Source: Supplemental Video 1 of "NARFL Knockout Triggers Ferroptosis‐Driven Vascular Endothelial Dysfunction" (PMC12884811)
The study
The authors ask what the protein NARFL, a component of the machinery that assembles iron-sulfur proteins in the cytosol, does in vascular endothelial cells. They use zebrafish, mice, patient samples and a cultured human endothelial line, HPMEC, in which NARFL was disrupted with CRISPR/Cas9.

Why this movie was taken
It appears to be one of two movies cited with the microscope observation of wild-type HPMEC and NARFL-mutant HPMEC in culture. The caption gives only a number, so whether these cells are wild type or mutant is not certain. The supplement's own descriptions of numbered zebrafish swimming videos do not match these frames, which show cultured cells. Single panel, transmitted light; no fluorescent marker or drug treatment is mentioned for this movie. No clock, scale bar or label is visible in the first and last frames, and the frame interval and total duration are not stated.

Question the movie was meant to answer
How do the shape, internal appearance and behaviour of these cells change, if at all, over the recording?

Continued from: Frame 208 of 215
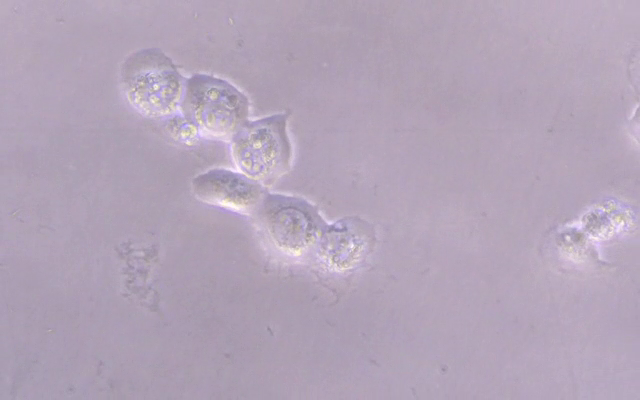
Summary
Endothelial cells spread by pushing out actin-driven lamellae, grip the substrate through integrin adhesions, and stay joined through junctions while actomyosin pulls. The movie shows nine held time points, starting at frames 1, 28, 52, 74, 99, 122, 145, 168 and 192, so timing is known only in frames. At frame 1, about seven cells formed an island with broad, thin lamellae. By frame 28 the small cell beside the gap had shrunk in place to a granular clump, probably its remains, and the island became a chain. By frame 52 a cell of the second island had also given way to bright granules. From frame 52 to 144 the chain's bodies stayed in place while margins ruffled and remodelled. At frame 145 several margins were angular, with straight edges between anchored points, probably because contraction outweighed protrusion. At frame 168 the outermost cell had drawn in, leaving probable retraction fibres, and bright, round bodies stood out in the three upper cells. At frame 192 these were more prominent, and the uppermost cell had lost its bright phase edge. Six cells stayed joined, and no division or sustained migration was visible.

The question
The movie answers this partly. Shape changes clearly: the island opens into a chain (frames 1 and 28), several edges become angular (145), and the outermost cell retracts to a smaller, fringed area (168 to 208). Internal appearance changes too, with round bodies accumulating from frame 168, although focus contributes to the contrast. Behaviour is mainly edge remodelling, then retraction, without net travel. Two cells were probably lost, one in each island. The six chain cells stay attached, but retraction, vacuole-like bodies and edge dimming suggest growing injury. The companion movie shows four well-spread cells that retract, round up and become granular, losing roughly half their visible area, so such decline is not peculiar to this recording. Neither movie's genotype is stated and there is no clock or marker, so none of this can be assigned to NARFL. Loss of another iron-sulfur assembly factor, FDX2, can cause senescence, apoptosis or ferroptosis in cancer cells [PMC11414659], but this movie does not report which, if any, operates here.

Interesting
Vacuole-like bodies crowd the three upper cells, and finer bright grains fill the outermost one, more than the spindle-shaped or middle cell. They could be swollen endosomes or lysosomes, or lipid droplets, reflecting stress or fluid uptake. I am fairly sure of the difference, unsure of its cause. LysoTracker, a lipid dye and fluorescent dextran, imaged through focus in both genotypes, would separate these.

The second island's rounded cell lost much of its bright phase edge at frame 168 and the uppermost cell at frame 192, neither clearly by spreading. Swelling after membrane failure would do this, but so would flattening; I am moderately sure of the dimming, unsure of the cause. A membrane-impermeant dye and quantitative phase imaging would tell.

Neighbouring cells lose spread area differently: the outermost cell retracts while the last upper cell keeps an anchored corner and the uppermost a dome-shaped lamella. Adhesion turnover may therefore be controlled cell by cell. Paxillin and actin reporters, traction force microscopy and ROCK inhibition would test this.

The granular clump stays against the upper cells through frame 208, and they neither visibly clear it nor reseal the gap. Annexin V with frequent imaging of labelled wild-type and mutant cultures would show whether such losses are death and depend on NARFL.

